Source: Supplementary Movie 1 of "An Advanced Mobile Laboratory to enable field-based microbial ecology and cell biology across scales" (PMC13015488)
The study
The authors built a truck-based laboratory with confocal microscopy, cell sorting and cryo-preparation, and used it at European coastal sites to study freshly collected marine plankton, mainly single-celled eukaryotes.

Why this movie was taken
It illustrates imaging of live, unfixed environmental plankton by confocal microscopy. The text does not name the organism or site. Colours are not stated for this movie; in the paper's similar overview images, grey is transmitted light, yellow is phycoerythrin autofluorescence, red is chlorophyll autofluorescence and blue is Hoechst, used to label DNA and dinoflagellate surface structures. The same scheme probably applies here, but this is unsure. Single panel, 88 frames, printed clock from 00:00 to 14:30 min (about 10 s per frame if evenly spaced). Scale bar 20 µm. Whether frames are single planes or projections is not stated.

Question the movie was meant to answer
What, if anything, moves or changes in and around a live plankton cell over about 15 minutes?

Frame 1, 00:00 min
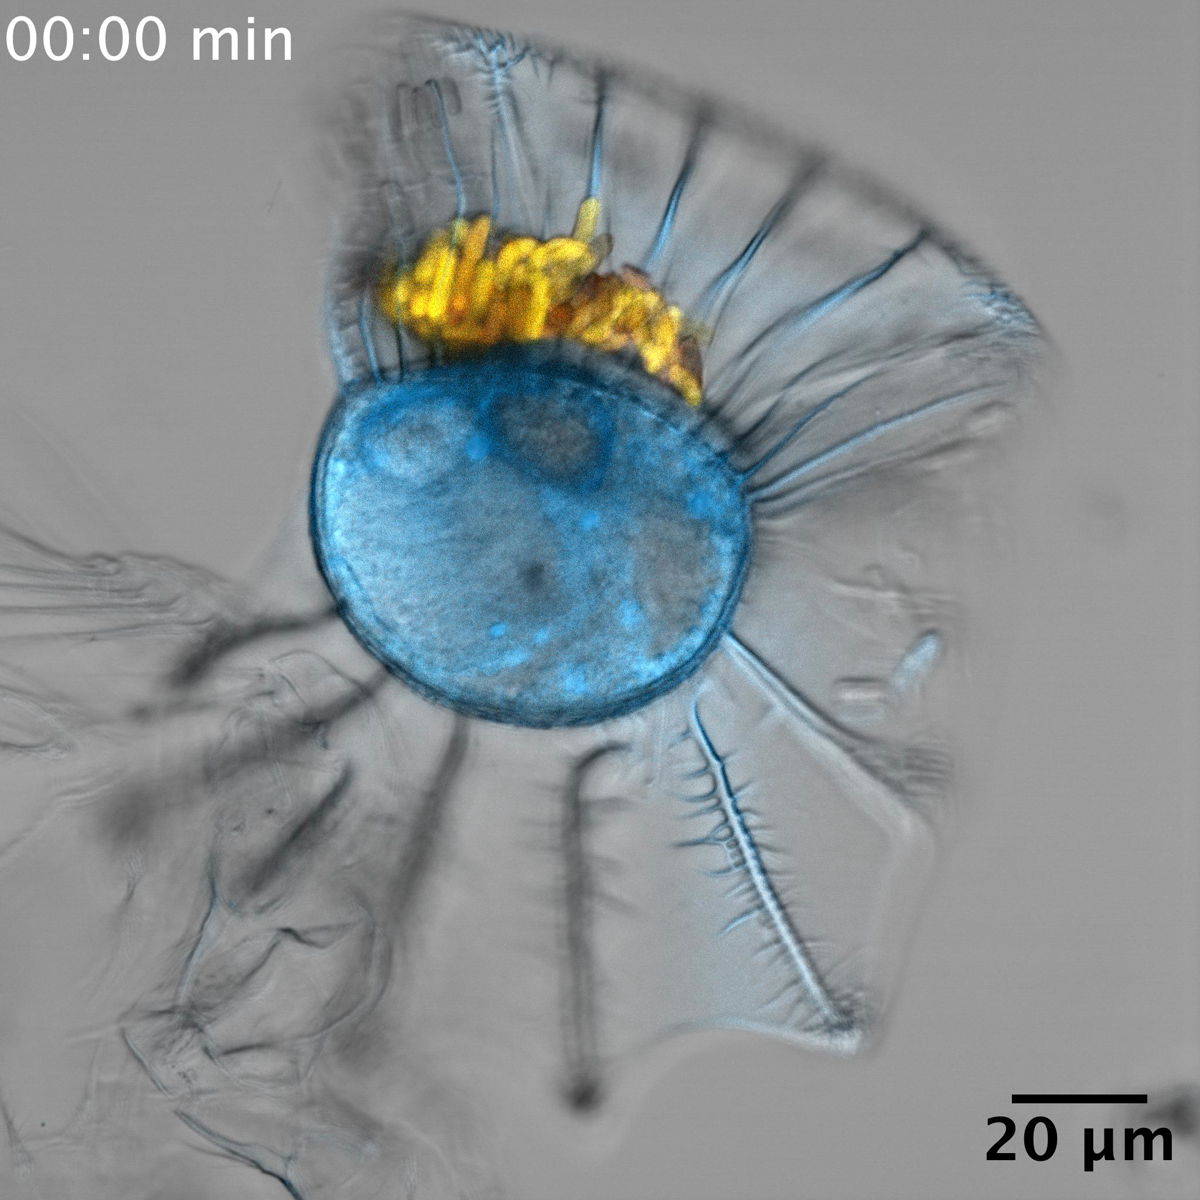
This is almost certainly *Ornithocercus*, a dinoflagellate that carries cyanobacteria outside its own cell. Cellulose plates enclose the body, about 65 µm across, and extend into thin, rib-stiffened lists: a cingular crown at one end and a ribbed sulcal sail at the other. In related cells, a transverse flagellum beats in the girdle and a longitudinal one trails from the sulcus; I cannot resolve either here. The crown also shelters a dense band of rod-shaped symbionts, whose strong signal, probably phycoerythrin, marks them as cyanobacteria. In other work, this chamber lies between two cingular lists and stays open to the sea (PMC11150560), and the symbionts divide there and pass to daughter cells (PMC8097063). Most relatives lack chloroplasts of their own; the host is thought to eat prey and may digest some symbionts. The absence of comparable pigment inside this body fits that picture.

The host looks intact at the start: its outline is smooth, and rounded, vacuole-like compartments lie beneath the girdle. Small bright spots dot the cytoplasm, and the large, finely striated region may be the nucleus with its permanently condensed chromosomes, although the probable Hoechst signal is too diffuse to prove it. Crumpled sheets beside the sail could be shed theca or soft mucus; one frame cannot separate these.

Nor can it show viability. The coming minutes test whether flagella beat, vesicles or vacuoles move, or symbionts shift within their chamber.

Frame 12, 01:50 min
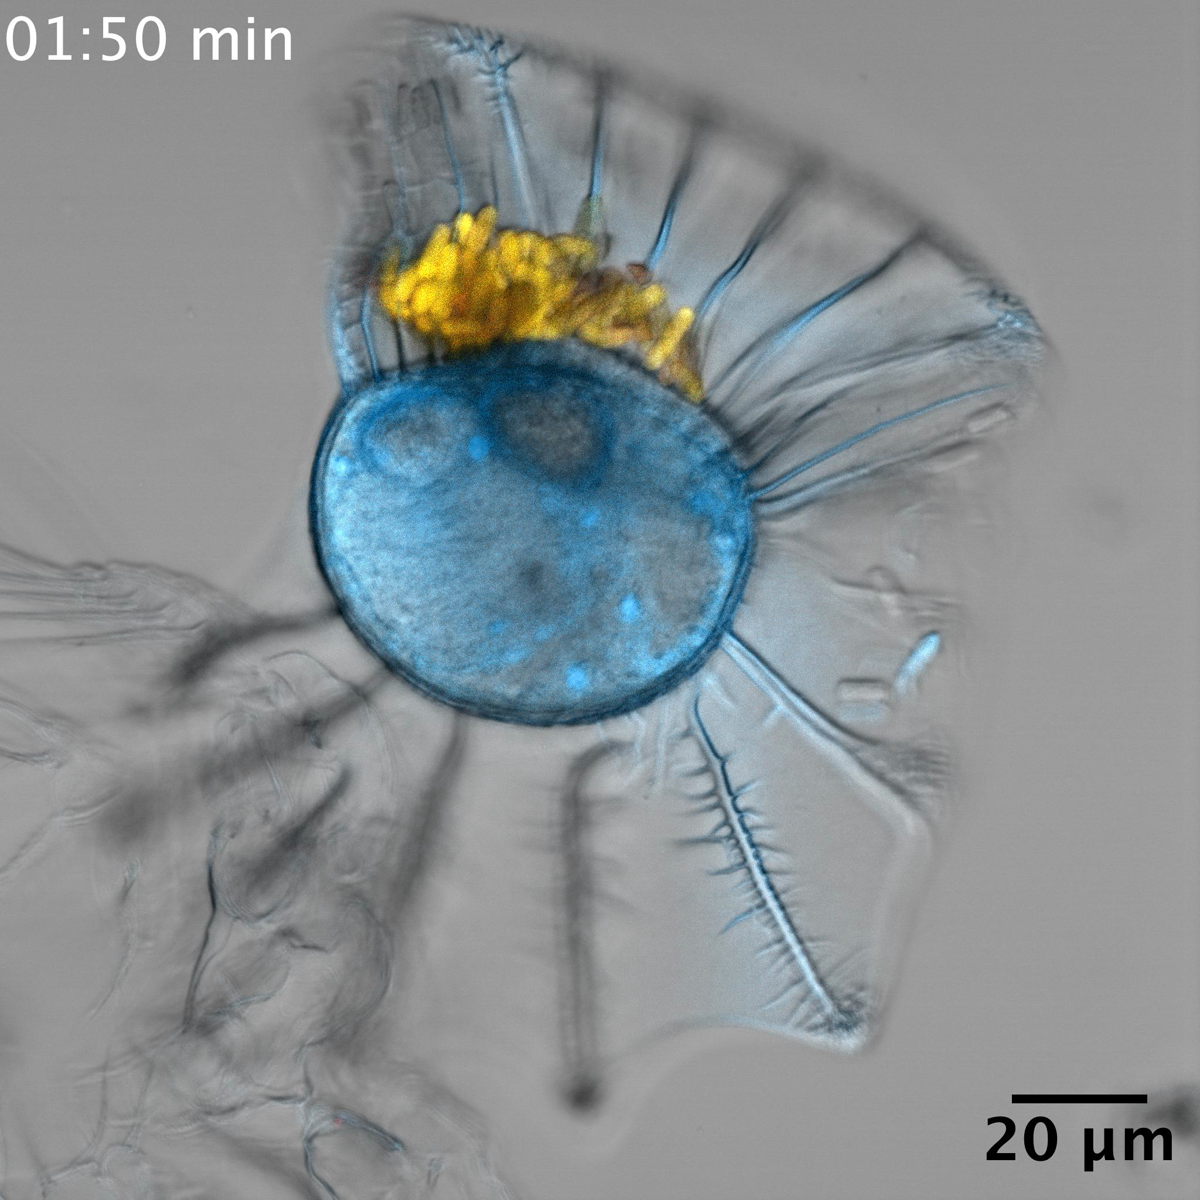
The host is holding still, and most of the change inside it and its crown probably comes from the whole cell settling to a slightly different depth. The two compartments beneath the girdle, the dark spot and the striated region stay in place, with no sign of swelling, collapse or fast cytoplasmic streaming. Some small cytoplasmic bodies brighten while neighbours fade near their original positions, so vesicle transport isn't established.

The cyanobacteria look rearranged: long parallel rods give way to a more rounded, knobbly cluster, a projecting rod loses its probable phycoerythrin signal, and another becomes distinct at the far end. Most of this happens in the first minute, just when the girdle, host edge and crown ribs also change most, which favours a depth change over crawling or host-driven sorting. Bleaching fits poorly, because the band's signal falls by about a tenth by 01:00 and then starts to recover.

The crumpled sheets beside the sail do more than blur. Their folds bend and slide while nearby sail ribs stay put, so this material is soft and moves independently of the host.

A flagellar beat, usually many cycles per second, could be missed at 10-second sampling. Viability remains open.

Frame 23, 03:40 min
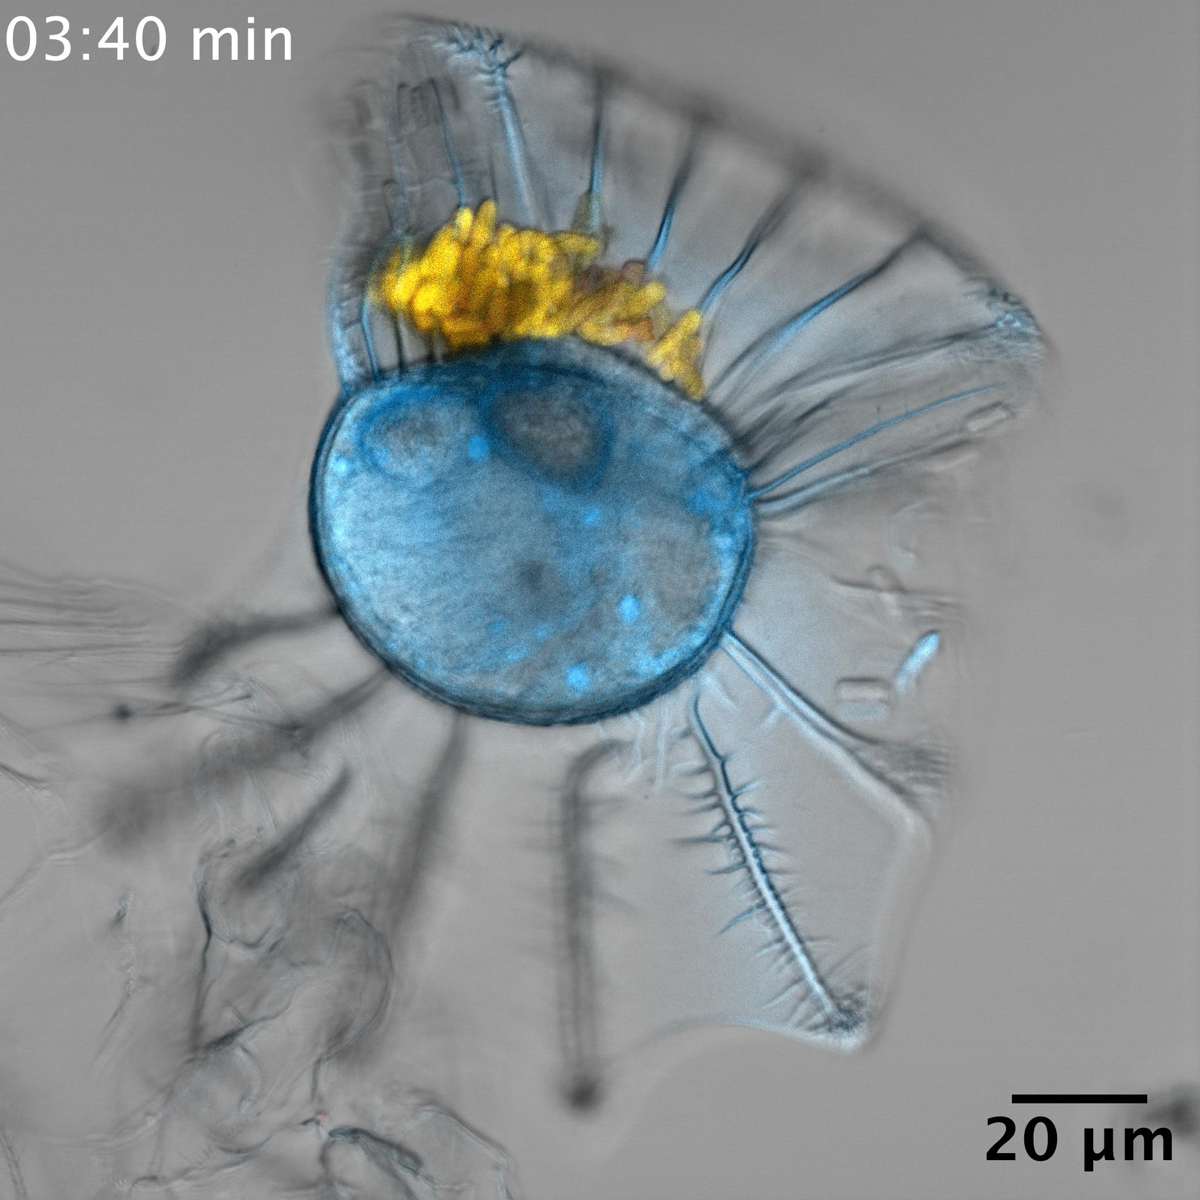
The sheets beside the sulcal sail slip in a burst between about 02:20 and 03:10. Their folds bend, spread and slide past one another, while the host's vacuoles and most cytoplasmic spots stay in place. A filament carrying a dark bead sharpens from a faint smudge from about 02:40, and the bead moves roughly 1.5–2 µm away from the host. Stiff cellulose lists should not fold this way, so mucus or a membranous, perhaps secreted, veil fits best. Slow water flow or a sudden release of tension could move it without any action by the host. Tiny specks with probable chlorophyll signal sit on the veil, one of them where strands meet, perhaps small algae or fragments stuck to it.

The symbionts also change gradually. Rods at the far end form a wedge, and darker gaps fill with probable phycoerythrin signal. Crown ribs keep changing alongside them until about 03:00, so a continued settling or tilt of the whole crown still explains much of this; loosely held cyanobacteria may shift as well. The host keeps its volume and internal layout, but nothing yet proves active cytoplasmic transport.

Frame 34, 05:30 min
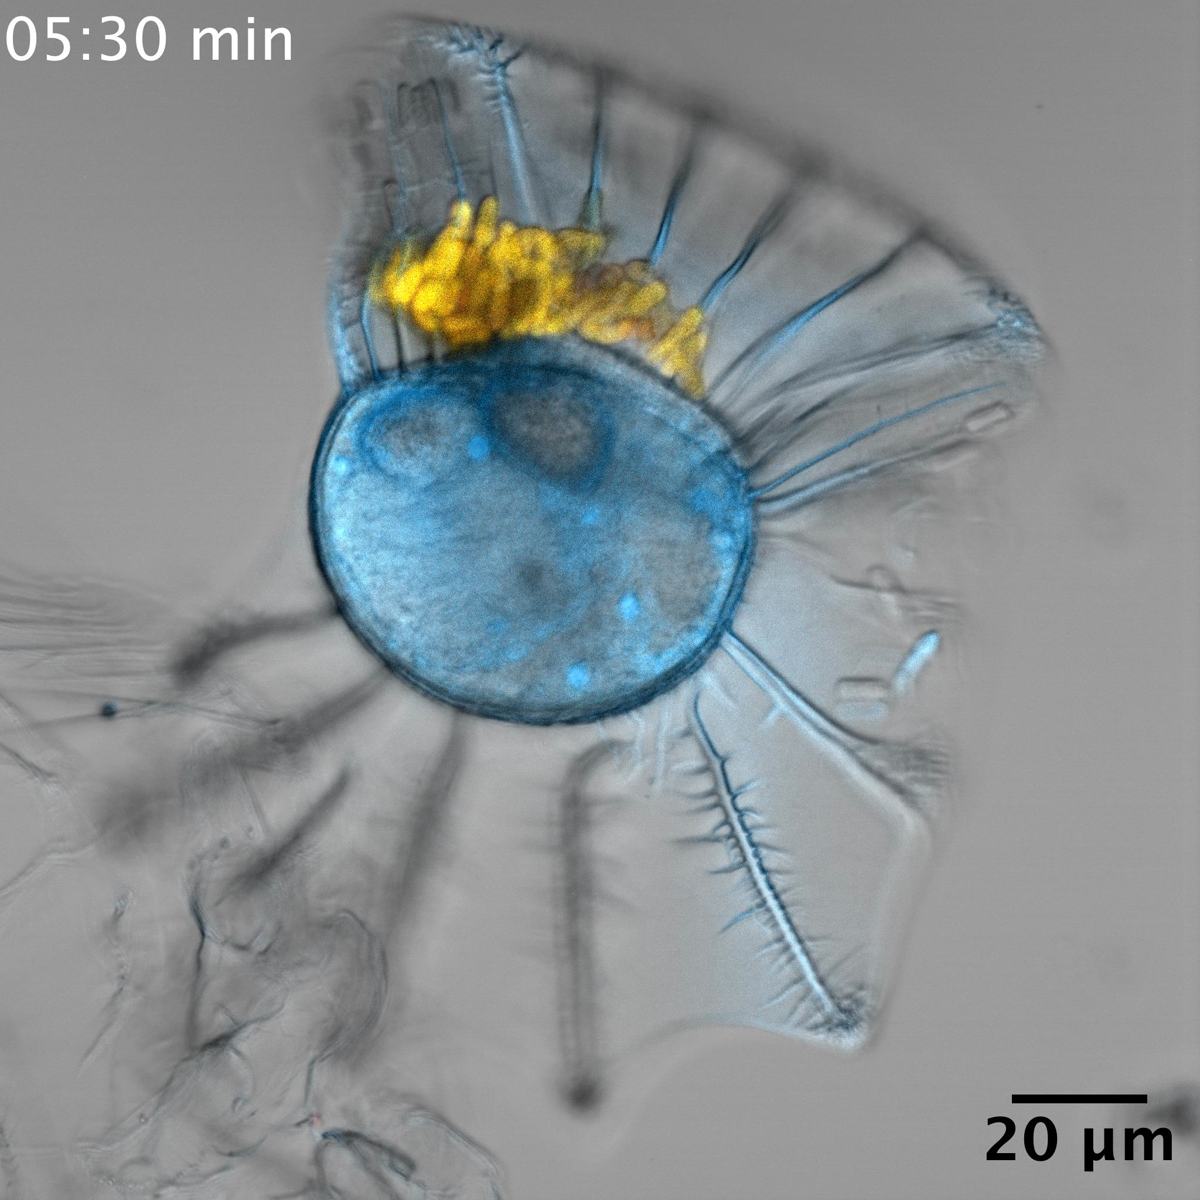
The symbiont band has largely settled. The wedge at its far end and the upright rods projecting from its outer side keep their places, with only slight changes in outline and in the balance of probable phycoerythrin signal. The crown ribs quiet down too. The earlier changes therefore look more like the cell and its loosely packed passengers settling, perhaps after mounting, than sustained motility. Some free-living marine *Synechococcus* swim without flagella (PMC3342319), but nothing here travels that way.

The host's two vacuole-like compartments and larger bright bodies also stay put, and its outline neither swells nor shrinks. Faint flecks change in the cytoplasm opposite the girdle, too weakly to establish transport. Anchoring in dense cytoplasm, low activity or death could all explain this stillness; it argues only against lysis.

The veil beside the sulcal sail remains the mobile part, but even it is quiet until the end. Its beaded filament straightens, and the bead shifts about 2 µm away from the host, roughly half of that in one 10-second step just before 05:30. So abrupt a step suggests a snagged, mucus-like sheet letting go rather than steady drift alone.

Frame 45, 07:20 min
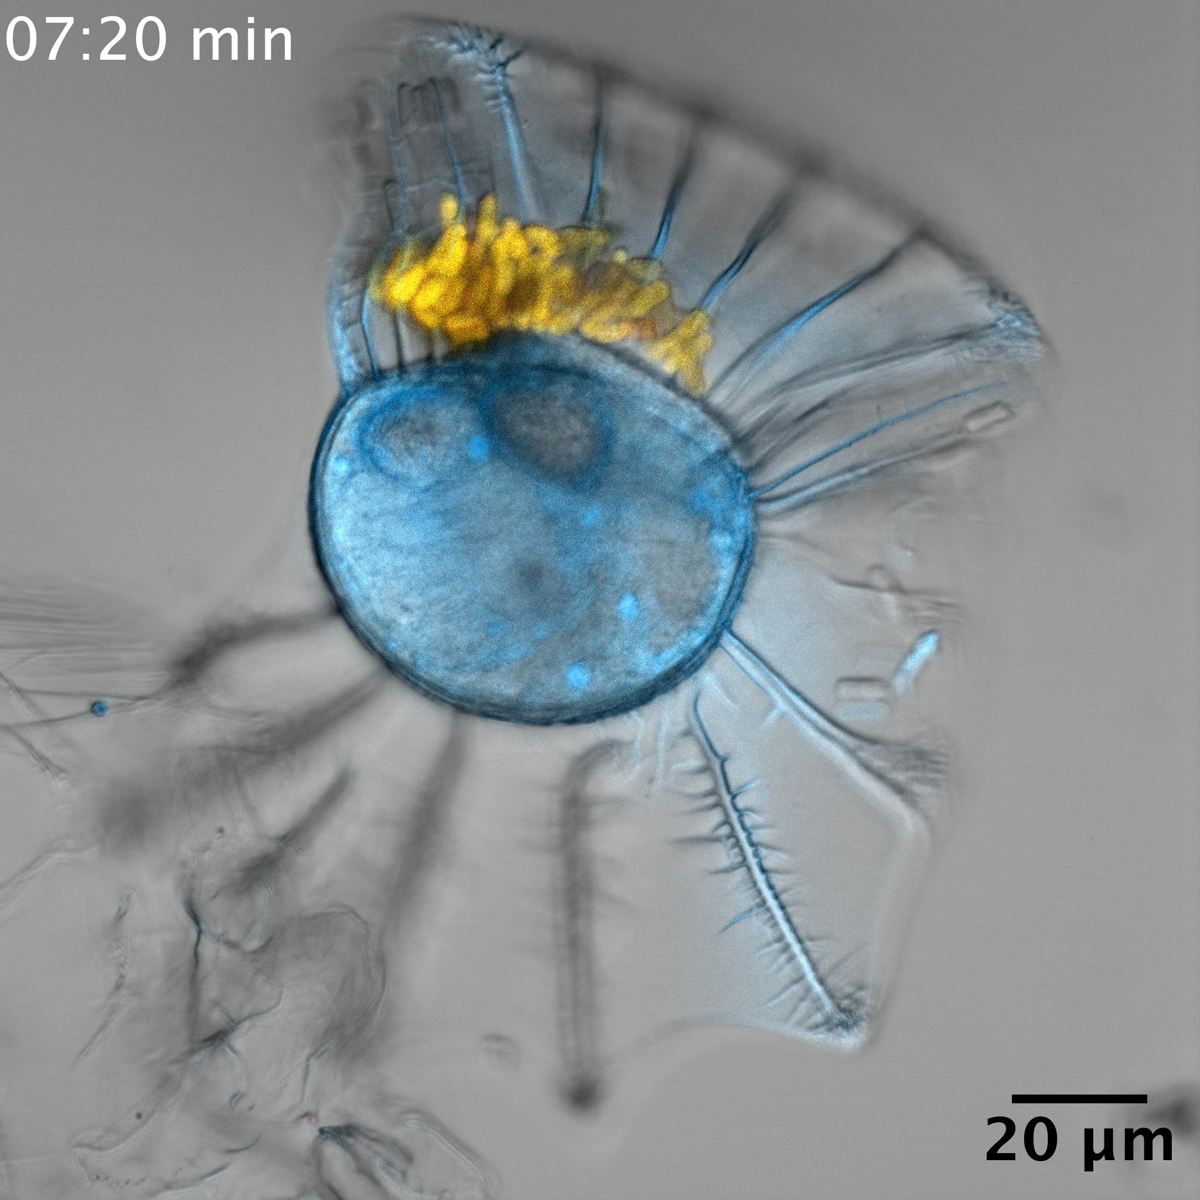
Part of the symbiont layer is rearranging again. One of two upright rods projecting from the band's outer side leans away from its neighbour, its tip moving roughly 2 µm and opening a clear gap, mostly during the first minute. The neighbour stays put and nearby crown ribs shift by only a few tenths of a micrometre, so focus drift or whole-cell motion cannot easily explain it all, although a sloping rod seen at a new depth would also seem to move. Division is unlikely, because cyanobacteria usually take hours to divide. The slow, smooth lean suggests a partly held cell, perhaps pushed by neighbours or weak flow. Other rods become more distinct, and a small tip emerges toward the far end.

Flow is now visible in its own right. From about 06:30 a free particle passes between veil and sail, away from the host, at roughly 0.4 µm/s. The veil itself slips once more just after 05:30 and then hardly moves. Its bead creeps 1.5 µm outward and gains probable Hoechst signal, probably by entering the focal plane rather than taking up dye.

The host's vacuoles and bright bodies remain in place, still giving no clear sign of transport.

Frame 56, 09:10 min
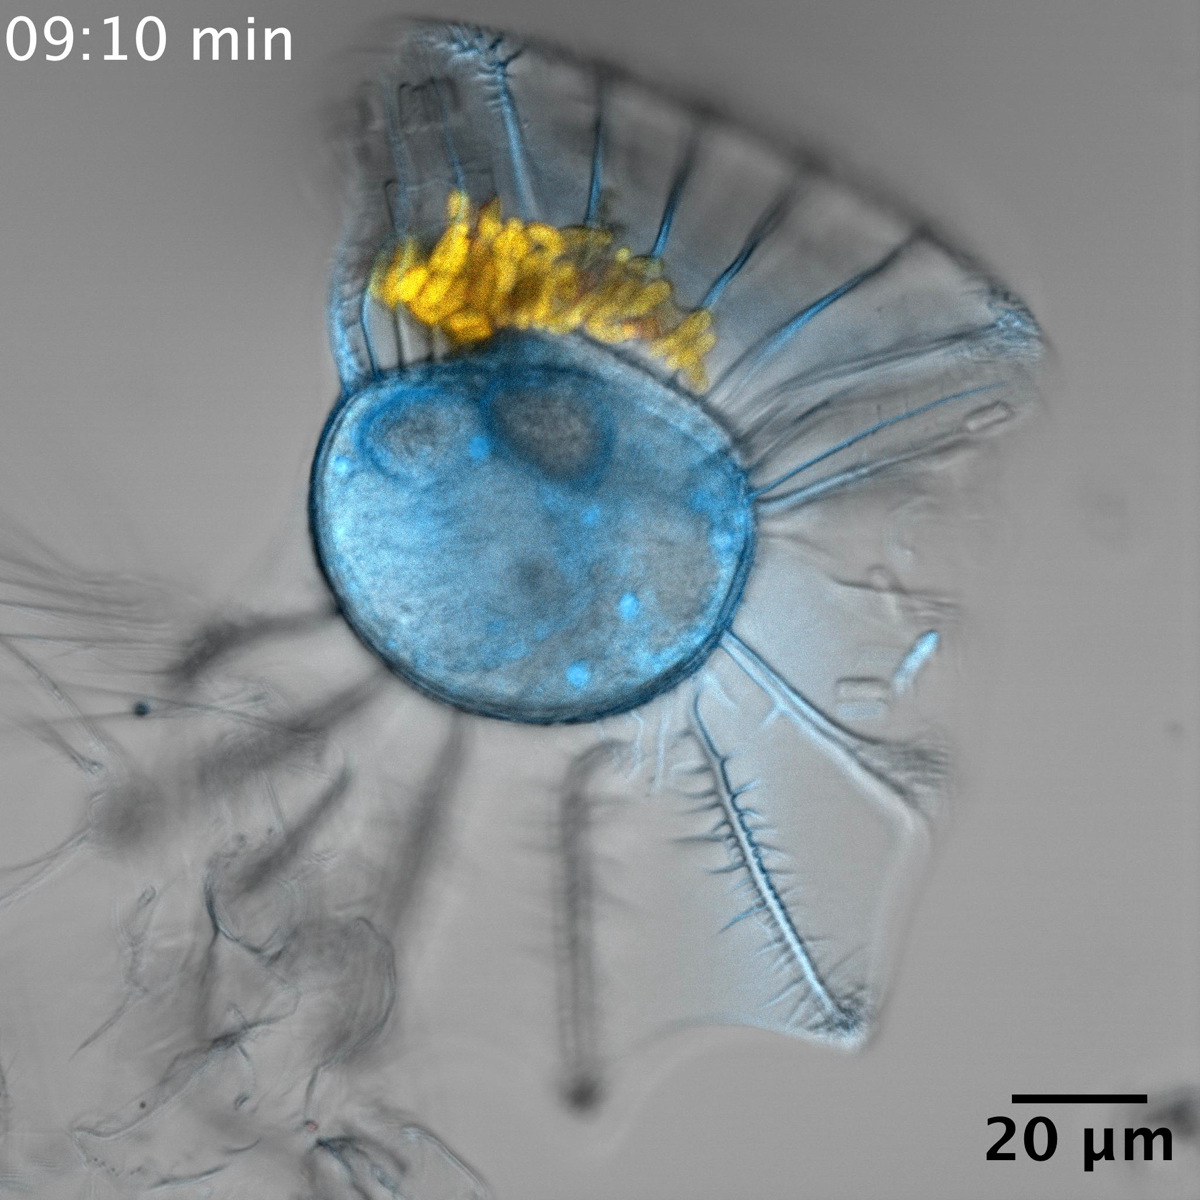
The veil material has changed direction and is being drawn back toward the host. The filament's bead, which had been drifting outward, now moves about 6 µm inward, slowly at first and with most of the travel after 08:20. Nearby strands fan out and the crumpled folds rearrange. The free particle beside the sail first slows to about 0.1 µm/s, then speeds up again to nearly 0.4 µm/s, but drifts away from the host and leaves view. These differing directions, around a host that does not move, rule out simple drift of the whole preparation; local water flow plus tension in a soft, tethered sheet is the likelier cause. The bead's probable Hoechst signal fades while its dark outline stays sharp, probably because it leaves the thin focal plane.

The leaning symbiont swings about 1 µm back toward its neighbour, turning at nearly the same time as the bead. That coincidence suggests, without proving, that one weak flow nudges both. The neighbour stays in place, but its outer half gradually loses probable phycoerythrin signal, probably by tilting out of the plane. Most other cyanobacteria keep their places.

The host's vacuole-like compartments and bright bodies remain fixed while its surroundings move, so nothing suggests that the host drives the veil.

